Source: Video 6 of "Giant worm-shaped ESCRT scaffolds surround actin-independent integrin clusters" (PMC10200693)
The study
The authors examine where ESCRT proteins, which remodel and cut membranes, are found in human immune cells and other cell types attached to a support, and how this relates to adhesion and the plasma membrane.

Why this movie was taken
It is part of the basic description of the ESCRT-III protein IST1 in living cells. Human blood monocyte-derived dendritic cells were electroporated with IST1-GFP (green), seeded on glass in serum-free medium and, per the methods, imaged from about 30 min later at room temperature. The green channel is TIRF, which shows mainly fluorescence close to the glass. The grey image appears to be transmitted light; the caption does not say. Single panel. The printed clock runs from 0.00 to 189.62 min. The caption gives a 19 min interval, but the file has about 500 distinct frames, so the true interval is probably much shorter. No scale bar is visible.

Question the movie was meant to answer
Where is IST1-GFP near the glass, and how does its signal behave over about three hours?

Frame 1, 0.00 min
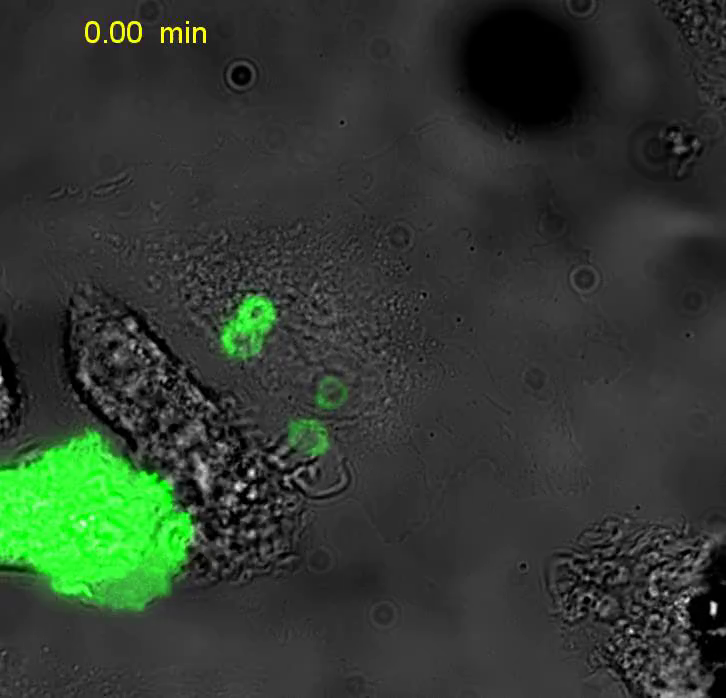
These are human monocyte-derived dendritic cells settling on bare glass, where they attach, spread thin veils and crawl. IST1 is a cytosolic ESCRT-III protein. From other work, it coats and constricts membrane tubes with its partner CHMP1B (PMC9303997), acts with spastin in endosomal tubule cutting (PMC5412567) and takes part in abscission. ESCRT-III also helps seal damaged plasma membrane. The experiment asks where IST1-GFP lies in the layer against the glass, and whether it stays diffuse, gathers into structures, or remains as the cell moves.

One dendritic cell expresses IST1-GFP strongly. Its adherent underside is filled with signal mostly at the display ceiling, so any fine pattern there would be hidden, but a paler lobe at its edge probably marks a thin veil or membrane less closely apposed to the glass. The elongated, granular dendritic cell touching it shows no detectable signal, as expected from patchy electroporation. Beyond that neighbour, IST1-GFP also marks four separate patches, a bright touching pair and two dimmer ones, within or beneath a very flat, grainy area. All four are already brighter at the rim than in the middle, so IST1 borders something rather than filling it. A faint curved boundary encloses a smoother area around the faintest ring; this may be the nucleus of an extremely spread cell, which would put the ring beneath it. No refractile vacuole or fragment stands out at the patches, which slightly favours flat membrane or adhesive contacts, but one frame cannot decide.

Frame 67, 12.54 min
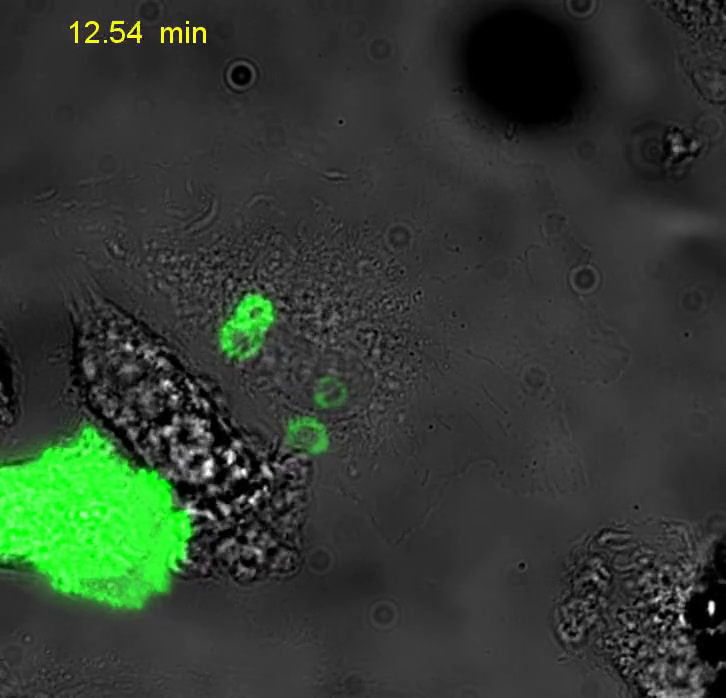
The dendritic cells keep remodelling their edges while the separate IST1-GFP patches hold their places and nearly their shapes for over 12 min. That persistence fits structures anchored near the glass better than freely moving endosomes, although IST1 molecules could still be exchanging within them.

The unlabelled cell's veil swells across the site of the lowest patch for the first 2 to 3 min and is withdrawn by about 4 to 6 min, without dragging the patch along. Before it is gone, from about 1.5 min, the cell extends a second veil next to the expressing cell, which folds back at about 8 min and becomes a granular lobe. Fine retraction fibres remain at its opposite, tapered end, so it is probably pulling its rear off adhesive sites while actin drives ruffling at the front.

Shifting curved ridges along the flat grainy area's margin look like ruffles, and a smooth oval with a curved boundary persists inside it, bordering the unlabelled cell's side. Together they favour a very spread living cell, with a nucleus pressed flat above the faintest IST1-GFP ring, over left-behind material.

The expressing cell's pale lobe brightens gradually through the interval, probably because membrane settles closer to the glass or cytoplasm flows in; TIRF cannot separate these from IST1 recruitment.

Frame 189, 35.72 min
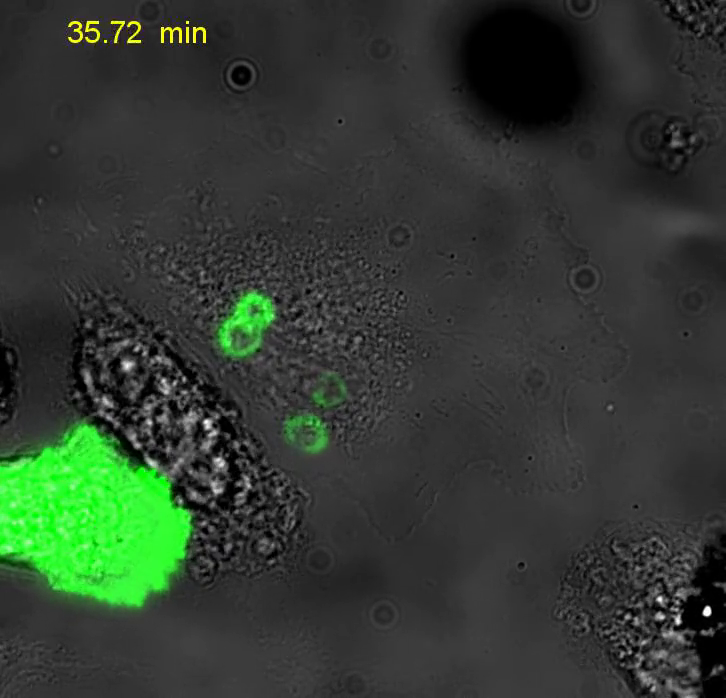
The IST1-GFP patches are now shown to be long-lived: all four keep their sites for 23 more minutes while nearby cell edges remodel. The lower ring of the bright pair hollows a little further, so its IST1 more clearly outlines a darker core. That could mean a rearranging coat around a compartment or contact, or a centre lifting away from the glass. From other work, the actin core of a dendritic-cell podosome lasts only about three minutes, although the integrins around podosome clusters persist much longer (PMC4179490). Each patch spans roughly a tenth of the neighbouring cell's length and outlasts such a core many times over, so a single podosome is unlikely, but a lasting integrin-rich contact is not excluded. The faintest ring starts to dim after about 22 min, while the lowest patch and the pair keep their signal. This argues against bleaching and for local IST1 loss or lifting at that ring, which lies beneath the flat cell's probable nucleus.

Ruffles along the flat cell's margin largely subside by about 24 to 28 min, while its grainy cytoplasm persists, so its edge has probably quietened.

The unlabelled cell makes no net advance and keeps its tapered end anchored, weakening my earlier suggestion of rear detachment; its front lobe keeps reshaping. The expressing cell's pale lobe fills in by about 24 min, after transient folds, consistent with membrane settling onto the glass.

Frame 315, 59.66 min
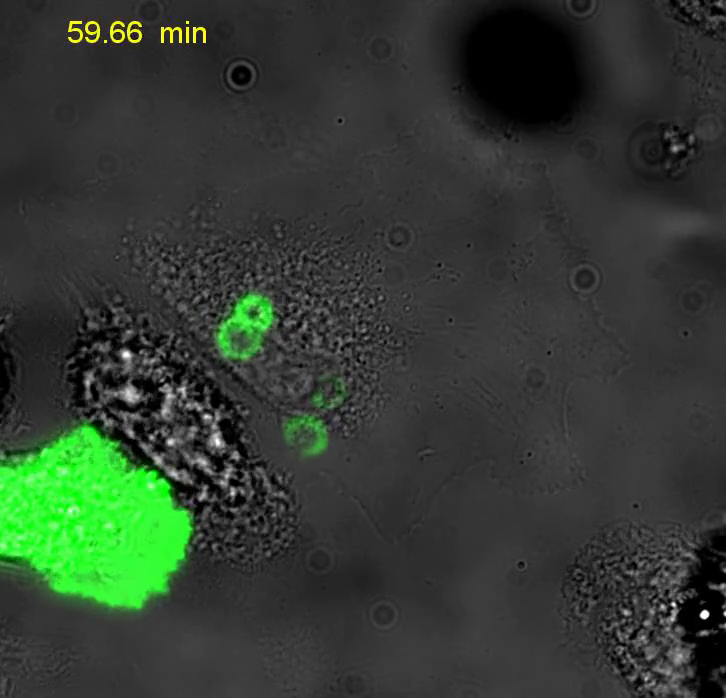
The IST1-GFP patches stay fixed for another 24 min but are remodelled unequally. The faintest ring weakens most, to about 70% of its starting signal, and opens into an arc; the bright pair keeps nearly all its signal while the centre of its lower ring darkens; and the lowest ring opens a gap on one side with only a slight loss. Because neighbouring patches share the same illumination, bleaching cannot explain these differences. IST1 is probably leaving locally, or parts of the membrane are lifting from the glass.

The flat cell is drawing in. Its grainy cytoplasm retreats from its far margin and grows coarser in contrast, a straight dark line begins to mark its edge facing the unlabelled cell, and the smooth oval, probably its nucleus, stands out better between the pair and the faintest ring. Retraction that thickens the cell would explain all three.

The unlabelled cell stays in place. Its front lobe loses its coarse, vesicle-like bodies by about 48 min, becoming finer-grained and pulling back slightly, while its smooth dark outline grows ragged, probably as the cell flattens. The expressing cell holds its footprint, suggesting stable attachment.

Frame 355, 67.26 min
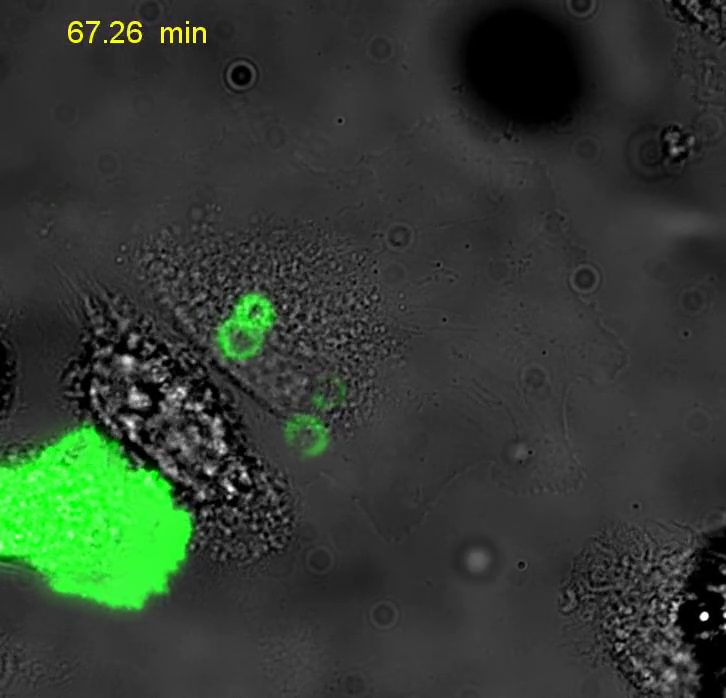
The IST1-GFP pattern near the glass has settled: all four patches hold their sites for nearly 8 more minutes, with the bright pair still hollow and the two dimmer ones still broken rings. The hollowing seen earlier has therefore slowed or paused. Stable rims could mean IST1 is retained on a lasting membrane or contact, even if individual molecules exchange; steady fluorescence cannot reveal that turnover.

The unlabelled dendritic cell is much busier inside than its position suggests. Its refractile, vesicle-like bodies shuffle continuously, and from about 63 min several stand out at the base of the front lobe, while the lobe stays fine-grained and becomes slightly more compact. Organelles are probably being moved by motors or cytoplasmic flow, though changes in cell thickness could also alter their contrast. Retraction fibres still tether the tapered end.

The flat cell's margin facing this neighbour sharpens into a straighter dark line, perhaps a thickened or tensioned edge. The expressing cell keeps its adherent footprint.

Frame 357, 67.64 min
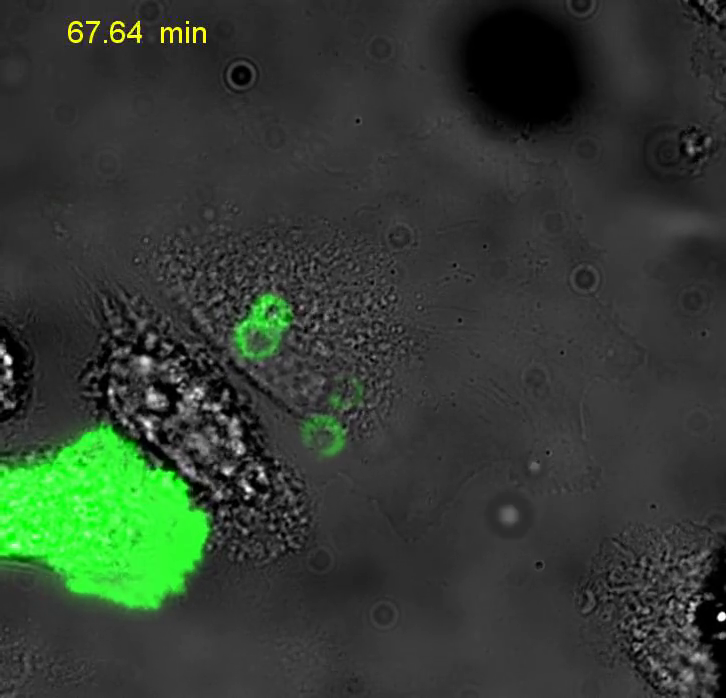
The cells did not visibly change shape in these 23 seconds. The dendritic cells and the IST1-GFP patches all shift together by the same amount, so this is a stage movement rather than migration. The patches keep their spacing, the bright pair stays hollow and the two dimmer ones remain broken rings. They therefore belong to the specimen and are not an optical artefact, but because everything moved together, the shift does not test how firmly they are attached. The pair dims by about a seventh in this single step while the lowest patch does not; a drop this abrupt, at the moment of the shift, probably comes from a change in illumination and should not be read as IST1 leaving.

The unlabelled dendritic cell keeps its refractile bodies at the base of the front lobe and its fibres at the tapered end, while the expressing cell retains its outline and the flat cell its straight dark margin. The shift brings more of a separate, thick and refractile cell into view beyond the unlabelled cell. The visible part of it has no detectable IST1-GFP, again consistent with patchy electroporation.

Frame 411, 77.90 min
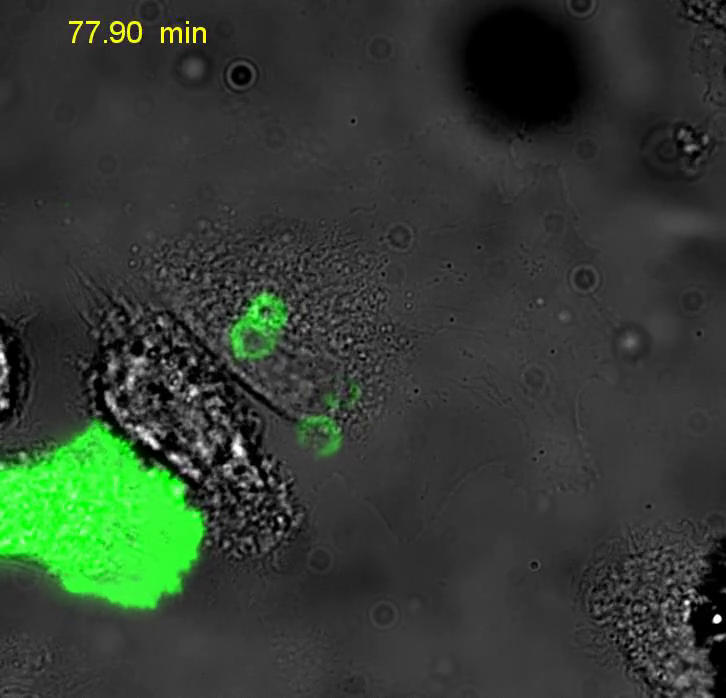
The unlabelled dendritic cell is reorganising its interior while staying in place. By about 73 min the large refractile bodies in its middle give way to smaller, darker granules, and bright material collects along the side pressed against the expressing cell and at the base of the front lobe. The lobe then narrows slightly and coarsens, so it is probably thickening as it draws in, with organelles moving back into it. Motor transport, cytoplasmic flow or actomyosin contraction could all contribute. The rear fibres still hold.

The IST1-GFP structures keep their sites despite this activity next door, and their signal no longer falls. The bright pair stays hollow, the lowest patch is a ring open on one side and the faintest an open arc, much as at the start of the interval. The steady signal supports my view that IST1 loss has paused, and shows that bleaching is slight.

The flat cell's margin facing this neighbour becomes a thicker, longer dark line, and the far edge of its probable nucleus draws toward that margin, back across the faintest ring, which does not follow. A contracting, thickening cell body would explain both. The expressing cell keeps its footprint.

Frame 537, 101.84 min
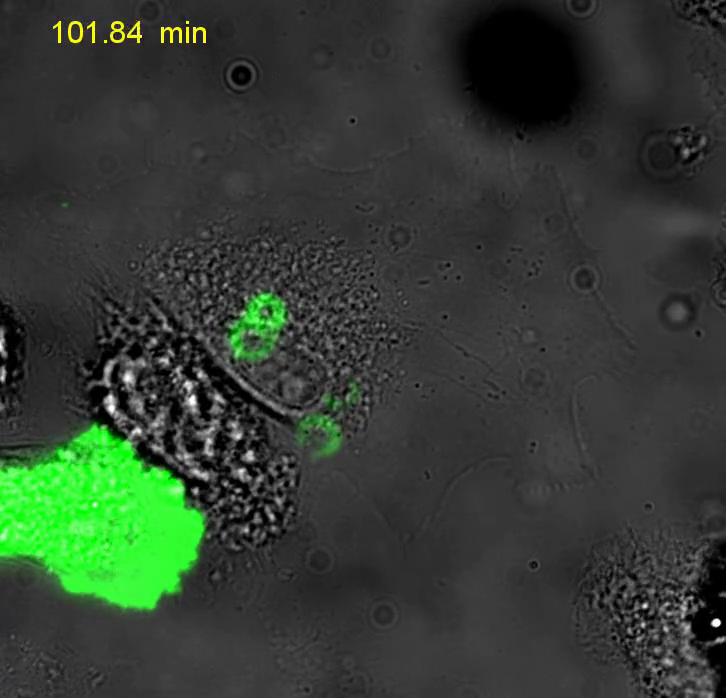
The very spread cell is pulling its nucleus into a more compact shape as its body contracts. The smooth oval beside the unlabelled cell gains a clear boundary from about 89 min, and rounded, nucleolus-like bodies show inside it by the end, which supports the nucleus reading, though no DNA marker confirms it. It is shorter than before and its far edge has withdrawn to the border of the faintest IST1-GFP ring, while the grainy cytoplasm gains contrast and the margin beside it carries a bright band along its dark line. From other work, nuclei flatten as cells spread and round again when cells round up (PMC8730821), so the cell is probably becoming thicker here. Faint, scalloped lines well outside the grains may be the edge of a thin, organelle-poor lamella that stays on the glass.

The IST1-GFP patches flank this nucleus and keep their sites and their signal. The faintest ring stays put although the nucleus has slid back from above it, so the patch is held at the glass side of the cell and not by the nucleus. Both rings of the pair remain hollow; the coarser cytoplasm over them, more than any change in IST1, makes them look mottled.

The unlabelled cell's interior coarsens into dark and bright strands and its front lobe retracts slightly, but it does not migrate.

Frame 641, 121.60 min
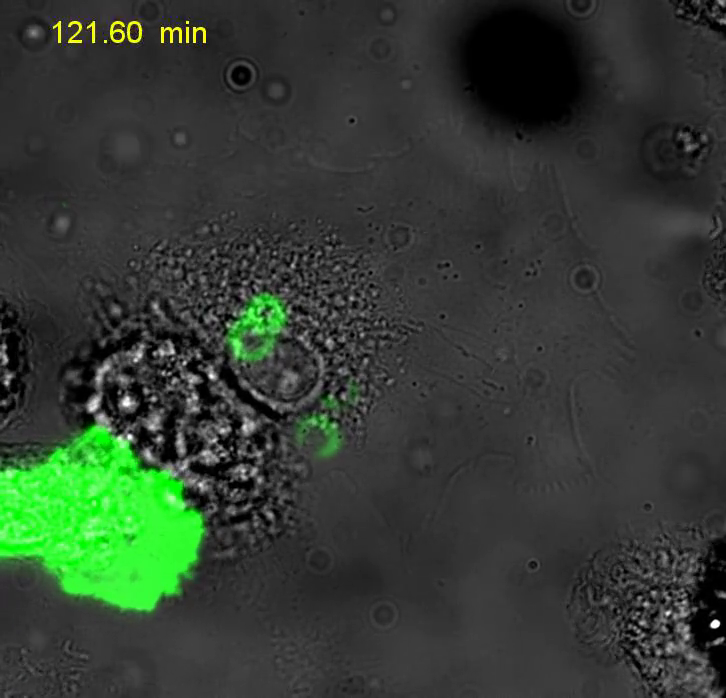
The unlabelled dendritic cell is giving up its elongated form. Until about 115 min it mainly reshuffles its interior, then its tapered end broadens into a blunt, dark-rimmed bulge and most of the fine fibres there are no longer distinct, leaving short, knobbly projections. From other work, a partial loss of adhesion can itself trigger cortical actomyosin remodelling that rounds a cell (PMC10165398), which probably fits here, although a small focus change could also blur the fibres. Its body bulges toward both neighbours and begins to lie over the nearest projection of the expressing cell. The front lobe turns fainter and less coarse, either thinning into a veil or starting to retract. Shape is changing without clear migration.

In the flat cell, the nucleus becomes rounder and more compact with a crisper boundary and a nucleolus-like body, and the cytoplasmic grains keep gaining contrast, so this cell is probably still thickening. The adjacent IST1-GFP rings stay in place with steady signal, so they remain independent of remodelling in both cells: the pair stays hollow, the lowest patch is a ring open on one side and the faintest an open arc.

The expressing cell keeps its footprint. Its signal looks more mottled near the unlabelled cell mainly because that cell's texture is now superimposed on it, so this does not show a change in its underside.

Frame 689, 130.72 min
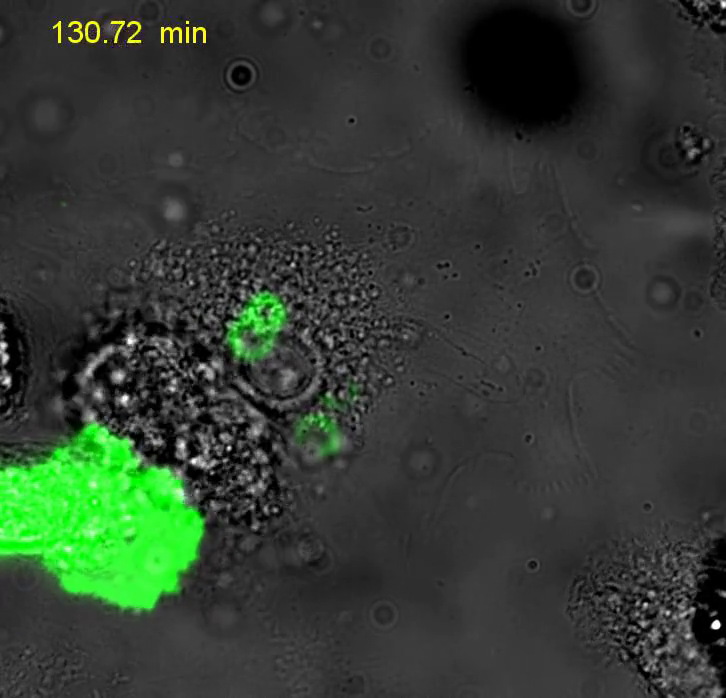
The unlabelled dendritic cell is pulling in its front. The faint veil at the lobe's tip shrinks over the first 3 to 5 min and is largely gone by about 126 min, leaving a shorter, knobbly edge, so the fainter lobe was retracting and not spreading. With the opposite end still blunt and dark-rimmed, the cell is compacting rather than crawling, probably as adhesion weakens and cortical actomyosin draws the edges in.

Between about 129 and 131 min, this cell's interior turns finer-grained and the thick dark line between it and the flat cell narrows. The flat cell's nucleus and grains stay equally sharp, so a focus shift is unlikely; a change in the height or position of the unlabelled cell's own edge would explain it better.

The IST1-GFP patches hold their sites, their signal and their form while their neighbour retracts: the pair is two hollow rings and the lowest an open ring, briefly blurred at the end by material drifting past. The expressing cell keeps its footprint.

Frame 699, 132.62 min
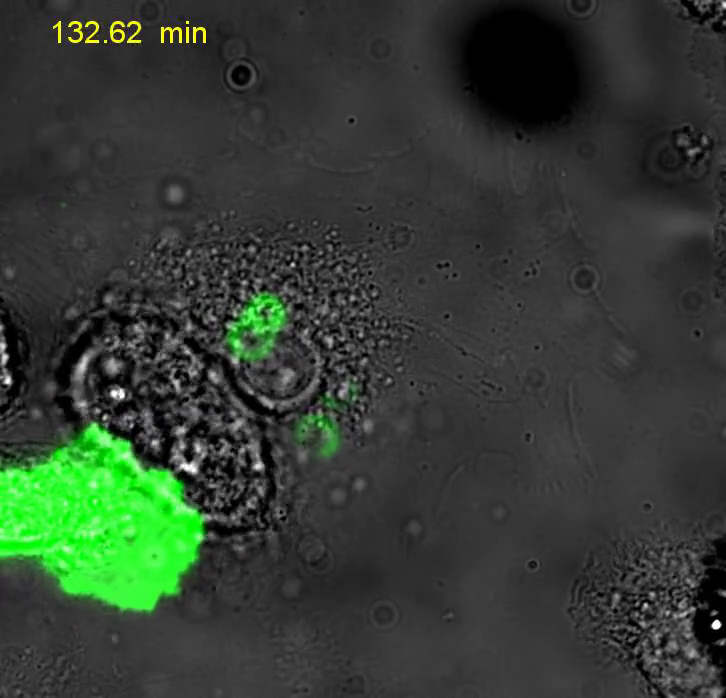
The unlabelled dendritic cell is rounding up at both ends. Within the first 23 seconds its ragged front lobe acquires a smooth, dark-rimmed contour, and by 132.6 min a thick rim also follows the blunt opposite end, as expected of a taller, steeper-sided cell. Cortical actomyosin has probably pulled the edge in as adhesion weakened. A small knobbly remnant outside the front tip may be membrane still stuck to the glass. The flat cell's grains stay similarly sharp, so a focus shift is a less likely cause here.

As it rounds, the cell's side leans over its expressing neighbour: its bright and dark rim now crosses the IST1-GFP footprint. The footprint does not give way, so the unlabelled cell is overriding a thin part of its neighbour rather than displacing its adherent underside.

The dark line between this cell and the flat cell's nucleus thickens again, so its earlier narrowing was transient; the line probably belongs partly to the rounding cell's own edge.

The IST1-GFP rings do not follow this contraction. The bright pair is essentially unchanged and the lowest remains an open ring, so their position does not depend on the neighbour's shape.

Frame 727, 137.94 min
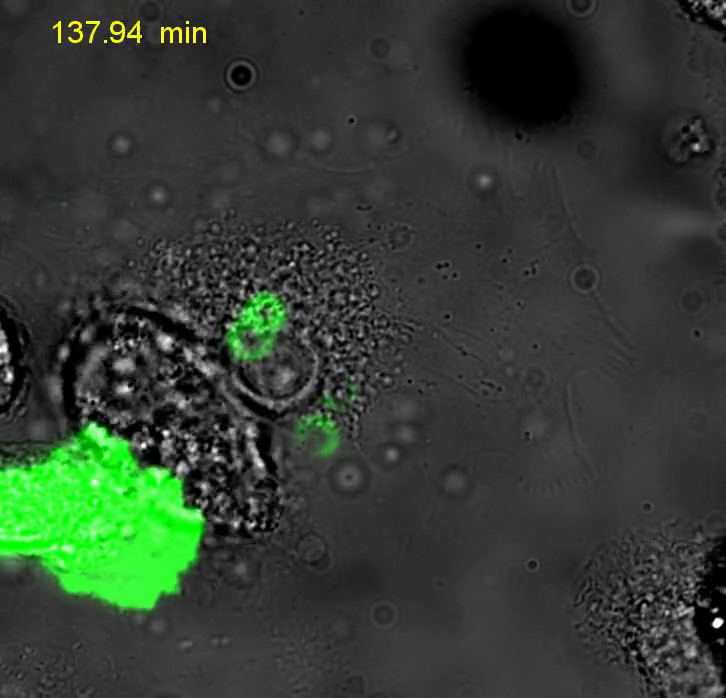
The unlabelled dendritic cell is now rounded mainly at its blunt former rear, while its front settles back onto the glass. The front lobe first tightens into a dark-rimmed bulb, clearest at about 133.8 min. From about 135.3 min the lobe loses that contour and broadens into a squarer, knobbly end, reaching toward the remnant outside its tip. My earlier reading of rounding at both ends was therefore only briefly true at the front. Cortical contraction probably eased there while surviving adhesions let the edge flatten again. The opposite end keeps its thick rim, so tension or adhesion probably differs between the two ends.

The cell's side facing the flat cell becomes a smoother arc, and its edge is now distinguishable from the line around the neighbour's nucleus. This supports the dark line having been partly the unlabelled cell's own edge.

The IST1-GFP rings and the expressing cell's footprint show no clear change, so this short contraction and relaxation next door does not displace them.

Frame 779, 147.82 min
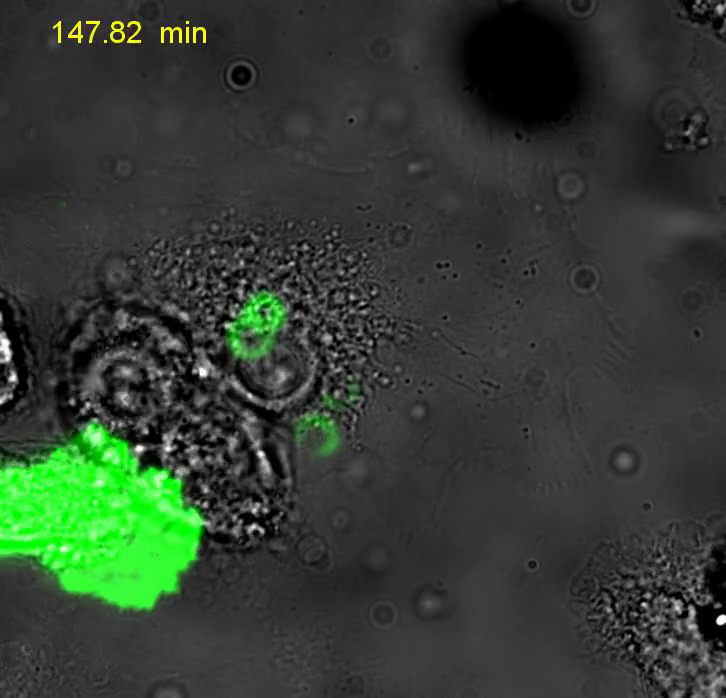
The unlabelled dendritic cell is relaxing from its rounded state and sorting its interior. At the blunt former rear, the thick dark rim thins and breaks into fainter, layered contours, most clearly after about 144 min, as expected if that end is becoming lower and less steep-sided. Inside it, from about 141 to 144 min, a smooth oval with two nucleolus-like bodies becomes distinct. This is probably the nucleus, with granular organelles now mostly on its front side. The front lobe broadens modestly, and its granules reach closer to its edge. Easing cortical contraction and renewed adhesion could together explain this, so the rounding was temporary rather than a step toward detachment.

The IST1-GFP rings barely change: the bright pair stays hollow and the lowest a crescent, so the structures persist through both rounding and flattening next door. The expressing cell keeps its footprint. Its signal looks uneven near the unlabelled cell because that cell's rim still lies over its thin margin and shows through, so the unevenness says little about its contact with the glass.

